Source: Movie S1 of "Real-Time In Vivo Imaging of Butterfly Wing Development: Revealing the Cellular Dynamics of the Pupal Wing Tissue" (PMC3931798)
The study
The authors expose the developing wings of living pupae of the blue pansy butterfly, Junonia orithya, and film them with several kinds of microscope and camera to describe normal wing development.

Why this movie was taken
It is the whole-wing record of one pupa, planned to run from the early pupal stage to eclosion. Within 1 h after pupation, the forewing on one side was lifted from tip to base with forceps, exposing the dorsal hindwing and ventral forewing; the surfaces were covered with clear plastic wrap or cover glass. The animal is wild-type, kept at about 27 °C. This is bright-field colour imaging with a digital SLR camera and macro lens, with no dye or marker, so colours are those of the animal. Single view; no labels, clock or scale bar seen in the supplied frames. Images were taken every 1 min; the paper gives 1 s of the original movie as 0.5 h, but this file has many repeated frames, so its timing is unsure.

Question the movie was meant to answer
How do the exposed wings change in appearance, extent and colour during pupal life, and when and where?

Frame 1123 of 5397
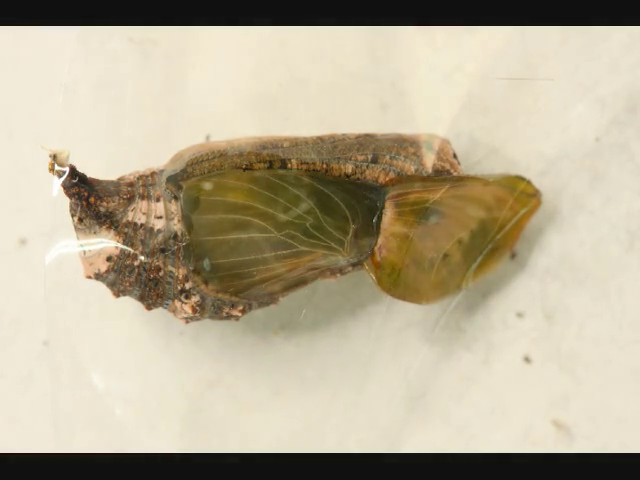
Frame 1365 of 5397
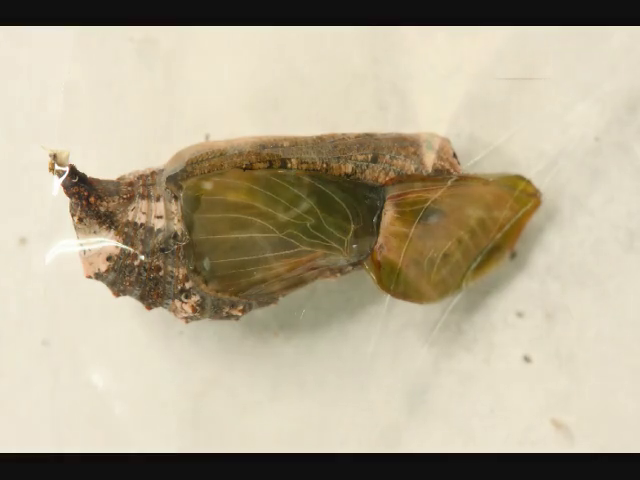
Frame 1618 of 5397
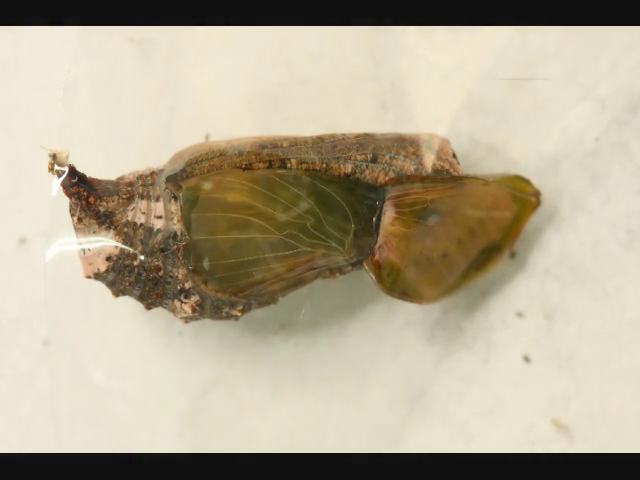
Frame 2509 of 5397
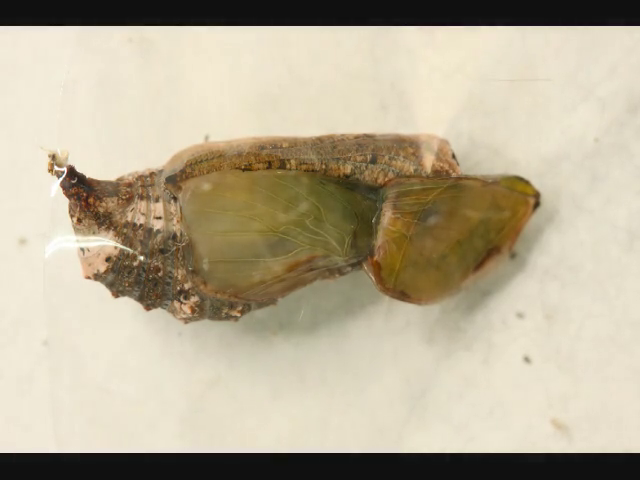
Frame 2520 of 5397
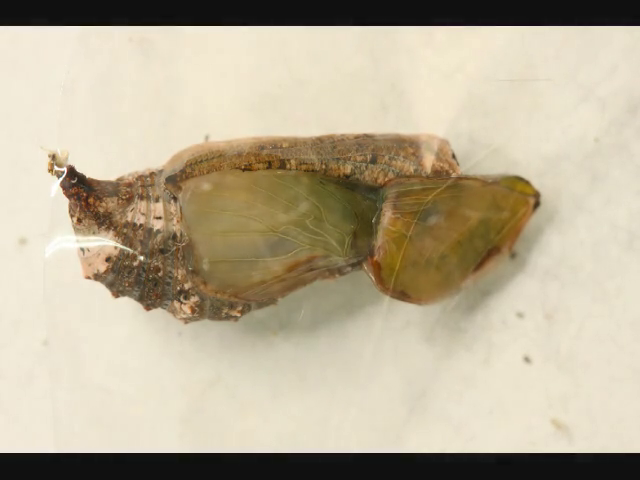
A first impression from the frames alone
Contraction pulses precede a lasting vein displacement, as if the sheet ratchets. In the kymograph the vein traces spike and recover before about 1618, with a strong pulse near 1600. Then at least two veins climb toward the front margin and never return, while a vein nearer the abdomen shows much less lasting shift. Reversible deformation therefore gives way to unequal irreversible displacement. Inference: repeated contraction may drive stepwise cell rearrangement, or release a tether to the overlying cuticle, so the adult sheet is repositioned. Slow contractions are known from related butterflies (PMC6237780); a causal link to net displacement is not established here. A simple relaxation or fluid shift after contractions could look the same.

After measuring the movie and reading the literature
Wing veins slide mostly smoothly after reversible twitches
In one living butterfly pupa the hindwing twitches and springs back, and later its veins slide over about eight hours to new positions in a mostly smooth, fan-like way; the twitches we could catch left behind little of that movement, but many twitches fell between samples and nobody has tested cause.

Two limits come first. Blocking contraction, the test that would show cause, cannot be done here, and samples are about 18 min apart in Movie S1 and 15 min in S2, against pulses every 10-20 min, so many pulses are missed.

The first reader saw something real. While the case, forewing and a cover mark stay within 0.5 px, the sheet contracts and springs back; later its veins take new positions. Of 13 vein crossings, 10 move 2-8 px toward the front margin, 2 barely move and 1 moves 3 px the other way. This is a fan-like spreading, not a rigid slide. Some veins later relax, so 'never return' is too strong.

The ratchet reading is not supported as the main cause, but it is not cleanly refuted. The shift runs from about 55 to 63 h by my clock estimate; its rate rises and falls smoothly, with no peak at three caught pulse times. In S2, movement in the main shift does not differ between 5 pulse windows and 25 others (p=0.51 at one site, 0.28 at another). Against this, the pulse at 1603 leaves a small residue that does resemble the later shift (r=0.66, about 5% of it, above all 18 pulse-free controls), followed by a brief reversal. Six earlier pulses leave about 2% each on average, without the same pattern. Together the seven caught pulses reach about 17% of the later shift at most. The second S2 site trends the ratchet way without significance, and S6 veins move in runs with plateaus that I did not compare with pulses.

What overlaps the shift is a boundary. A sharp-edged dark patch at the outer margin closes from about frame 1560 to 1800. In S2 a similar border travels outward, jumping back briefly at pulses, while the veins bend one way and then the other. Lasting vein shift is seen in S2 and S6 at a similar age, but in S3 only later, so 2 of 3. The source calls the border a possible appression front; later papers describe peripheral adjustment, in which epithelial layers move and push tracheae. I infer that S1 shows this process; which layer moves is untested, and tracheae may slide separately.

The source paper already reports the pulses, later enlargement, vein spreading and its own doubt about cause; PMC8320941 says that the relation remains to be clarified. The addition is modest: directions per vein and an undersampled test in two movies. The original one-minute images and blocked contraction are needed.

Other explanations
1) Ratchet, each contraction leaving an irreversible step: about 12% as main cause. For: 1603 residual patterned like the later shift (r=0.66, 4.8%); earlier pulses +2.0% each (sem 1.2); S2 x500 trend; S6 plateaus; Fig. 8e frequency and distance rise near each other. Against: the 7 caught pulses before the shift sum to about 17% of it at most; no rate peak at the 3 caught pulse times in the shift; S2 x220 no difference (5 vs 25 windows). Missed pulses prevent exclusion.
2) Contractions permissive (loosen the sheet from cuticle or move fluid so that layers can slide): about 30% as a contributor; overlaps the best explanation. For: in S2 the front jumps back at pulses and recovers. Untested causally.
3) Tracheae slacken or slide while epithelium stays: about 15% for part of the signal. For: PMC8320941 reports tracheae pushed, loosened, restretched; S2 lower trachea becomes wavy. Against: whole-wing fan and edge closure.
4) Camera, cover, splice or exposure: <3%.
5) Elastic recoil of the 1603 pulse: <5% for the shift itself; may explain its small residual.

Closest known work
Nearest: PMC8320941 (opened), Zizeeria maha: margins shrink, expand and coalesce (about 76 h), pushing tracheae to new relative positions; contractions 'clearly different' from this but 'their relationship is to be clarified'. Differs: species, mostly forewing, no step test.
PMC3931798 (source, opened): same movie; pulses, expansion, vein spreading, front.
PMC6237780 (opened): 12 species; peripheral adjustment, loosened tracheae; expansion 'likely in concert with' contractions; no vein tracking.
PMC4574473 (abstract only): Drosophila hinge contraction and tissue flow. PMC4445457, PMC5589913, PMC8061695 (abstracts only): cell-scale ratchets; leads only.
Left as new: per-vein directions in one S1 pupa and an undersampled step test in S1 and S2.

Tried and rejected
My first statement that the 1603 residual is unrelated to the later shift was wrong: the check in a check gave r=0.66 and 4.8%, and it is withdrawn. Dense optical flow agreed for the 1603 contraction (divergence -0.026) and 1640->1750 (+0.018), but gave -0.007 for 1640->1920, opposite to the tracked spreading; scale texture, exposure and a glare line changed, so I do not rely on it, but it did not support me. Automatic S1 front detection failed after about 1750; timing of closure is by eye and kymograph. S2 front trace jumps between edges and the S2 x500 trace is noisy. S6 left vein lost after about 740; S6 pulses not scored. A check's 20/50/80% times contaminated by the 1603 spike in two traces. The multi-vein pulse detector missed small pulses after 1729, so span dips were used.

